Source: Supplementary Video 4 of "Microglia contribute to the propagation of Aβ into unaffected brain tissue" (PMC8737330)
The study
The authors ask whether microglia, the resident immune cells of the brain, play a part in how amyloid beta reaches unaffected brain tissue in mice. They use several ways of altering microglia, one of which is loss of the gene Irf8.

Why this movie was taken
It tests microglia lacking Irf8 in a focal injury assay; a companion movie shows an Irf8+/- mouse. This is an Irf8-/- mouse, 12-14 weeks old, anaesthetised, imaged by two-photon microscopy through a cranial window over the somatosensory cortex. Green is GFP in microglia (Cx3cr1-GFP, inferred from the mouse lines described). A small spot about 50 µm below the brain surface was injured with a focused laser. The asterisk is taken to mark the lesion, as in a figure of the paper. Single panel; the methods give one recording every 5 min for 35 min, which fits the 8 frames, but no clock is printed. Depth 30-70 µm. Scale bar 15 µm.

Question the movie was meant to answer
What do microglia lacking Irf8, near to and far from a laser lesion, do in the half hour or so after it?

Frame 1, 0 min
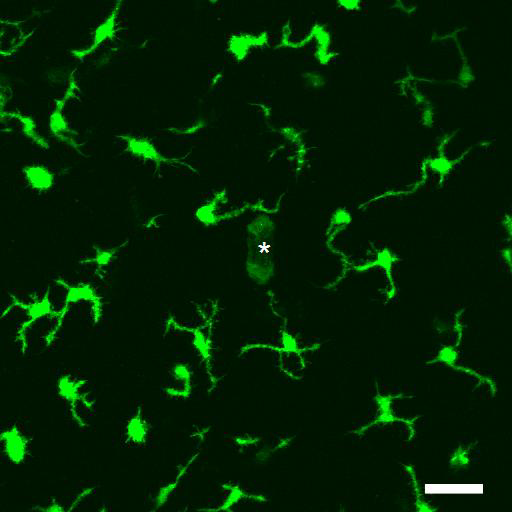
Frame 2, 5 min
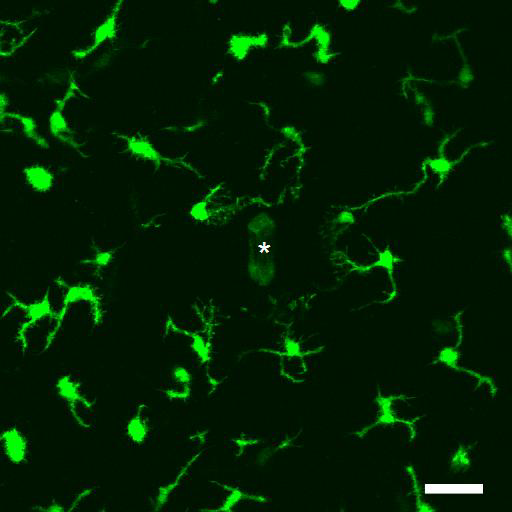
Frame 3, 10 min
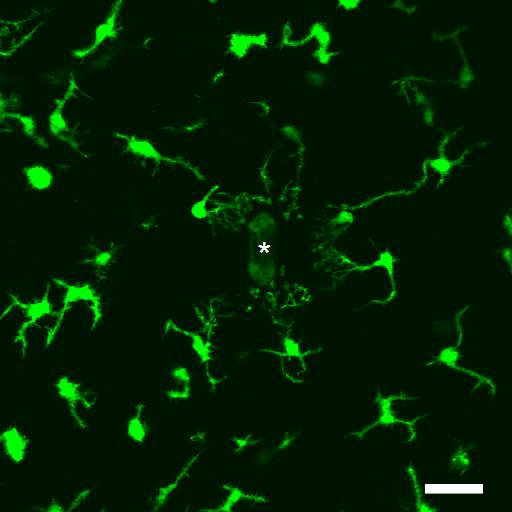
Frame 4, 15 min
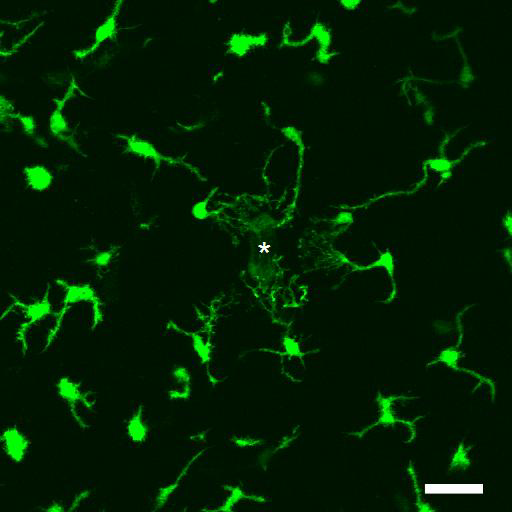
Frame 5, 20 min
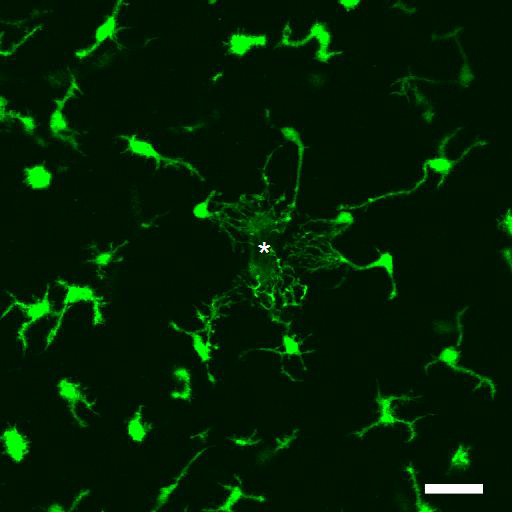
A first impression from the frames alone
A responding microglia strips the spiky fringe from its own body as it polarises toward the wound. Seen: at 0 min this cell has a fringed body and one stout branch. By 10-20 min the body is smaller and smooth-edged, the rear is almost bare, and nearly all processes leave the wound-facing side. Distant cells keep their fringe over the same frames, and most of the change precedes the large depth shift at 30 min. The notes describe shortened rear branches but not this loss of body-surface spikes. Inference: fringe membrane and actin may be a reserve spent on directed growth, or a purinergic signal may suppress filopodia over the whole cell while promoting growth at the front. A reserve could matter more in Irf8-null cells, which have few branches.

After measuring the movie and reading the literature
Three wound-facing microglia look smaller; spike loss unproven
As brain immune cells lacking Irf8 reach toward a laser wound, the bodies of three of the five nearest ones look about a quarter smaller on screen, but the claim that the nearest cell sheds a spiky fringe is barely measurable.

Tests that failed or could not be run come first. Whether the spikes persist above or below the displayed depth, and whether cell surface is conserved, needs z-stacks and a membrane marker, which do not exist here. Rear near-surface signal does not follow distance from the wound (p 0.36; near versus far p 0.087), and spike counts show no difference.

Microglia near a laser wound send processes to it. The first reader proposed that the nearest Irf8-null cell also strips a spiky fringe from its body.

The polarisation is plain: from 5 min a spray of fine processes leaves the wound-facing side of that body.

The smaller body is measurable in the named cell, 214 to about 150 pixels by 10-20 min, before the large depth shift at 30 min. Across seven thresholds, 3 of 5 near bodies stay below 0.80 of their start and 0 of 14 distant ones do. One of the three also moves and dims, leaving two clean cases. Of the other two near bodies, one never shrinks and one does so only at some thresholds. The group difference holds at thresholds 60-100 and is lost at 120 and above.

The fringe is the weak part. The named cell has one or two rear spikes to lose, within compression noise. Its rear signal falls by a quarter, later than its body; another near cell rises to 1.75, and 2 of 14 distant cells fall as well. One different cell, 31 µm away, is spiky to 10 min and smooth by 25 min, a change the counters missed. Two responders keep their spikes. Spike loss is therefore seen clearly in 1 of 5 near cells.

In the Irf8+/- movie, 4 of 4 near bodies lose rear signal, which is branches. Shrinkage is absent there in 3 of 3 at thresholds 80-180 and appears in one of three at 60 and at 200. One movie per genotype cannot establish a genotype effect.

The simplest reading is ordinary polarised redeployment, with local depth change a real rival. A membrane reserve or purinergic suppression is untested, and spikes persisting in responders speak against cell-wide suppression.

The paper scores responding cells, process distance and speed, not body size or surface. The nearest opened paper, PMC4424843, already shows near cells spreading toward injury and far cells not. What remains is an apparent shrinkage in three cells, of low interest until z-stacks confirm it.

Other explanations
1. Local depth or tissue displacement near the lesion (about 25%). For: laser damage can shift near tissue; (341,217) moves and dims between frames 1 and 2; size effect depends on threshold, as a focus or brightness change would give; slow far-field decline. Against: global shift at most 0.3 px per step to frame 5; cores of the other four near bodies stay at 246-255. Local z change cannot be excluded.
2. Compression, saturation and normal surface turnover (about 13% as full cause; likely the main source of the fringe impression on the named cell). For: fringe is 1-3 px wide in block noise; distant spike counts vary by several per frame; 2 of 14 distant cells lose rear signal too. Against: the named body shrinks at all seven thresholds.
3. Membrane or actin reserve, or cell-wide purinergic suppression of surface spikes (about 7%). For: 1 of 5 near cells visibly goes smooth over 15-25 min. Against: 2 of 5 keep spikes while growing; in the named cell the body shrinks before the rear signal falls. No membrane, actin or receptor readout exists.

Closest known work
Nearest opened: PMC4424843 (passages opened), laser injury in mouse cortex: processes of first-ring microglia spread toward the injury, second-ring cells do not. Same near-far polarisation; differs in normal Irf8 and no body-surface or body-size time course in the passages read. What is left as new is only an apparent body shrinkage in 3 of 5 near Irf8-/- cells and one cell going smooth.
PMC8737330 (source, passages and figures opened): same movie; process response only.
PMC5783715 (passages opened): directed motility needs P2Y12, ramification and surveillance need THIK-1; closest mechanism for separate control of protrusions, no body-spike data in passages read.
PMC3498170 (passages opened): Irf8-deficient microglia have one quarter of normal surface area with similar volume; static.
PMC3546867 (passages opened): Irf8-/- microglia have fewer, thicker processes; no live lesion imaging in passages read.
PMC4634193 (passages opened): soma size and laser lesion after seizures, in slices; size compared between groups, not followed after a lesion in passages read.
PMC6513965 (passages opened): photodamage-directed motility; body signal masked out.
From memory only, untested: cAMP-driven filopodia in microglia; not returned by a check.

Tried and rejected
Disc-opening area merges thick branch bases; inscribed area used instead. At first I counted 4 of 5 near bodies as smaller from threshold 100 alone; a sweep over seven thresholds cut this to 3 of 5 and showed the group difference vanishing at 120 and above. Spike counts and thin-projection area (p 0.24, 0.74) found nothing and missed the visible case, so they are not proof of absence. Rear signal picks up that case but rises to 1.75 in one near cell and falls in 2 of 14 distant cells. Global drift rejected for frames 1-5. Six literature searches on filopodia, retraction, process withdrawal and body shrinkage gave no direct match in titles and openings.

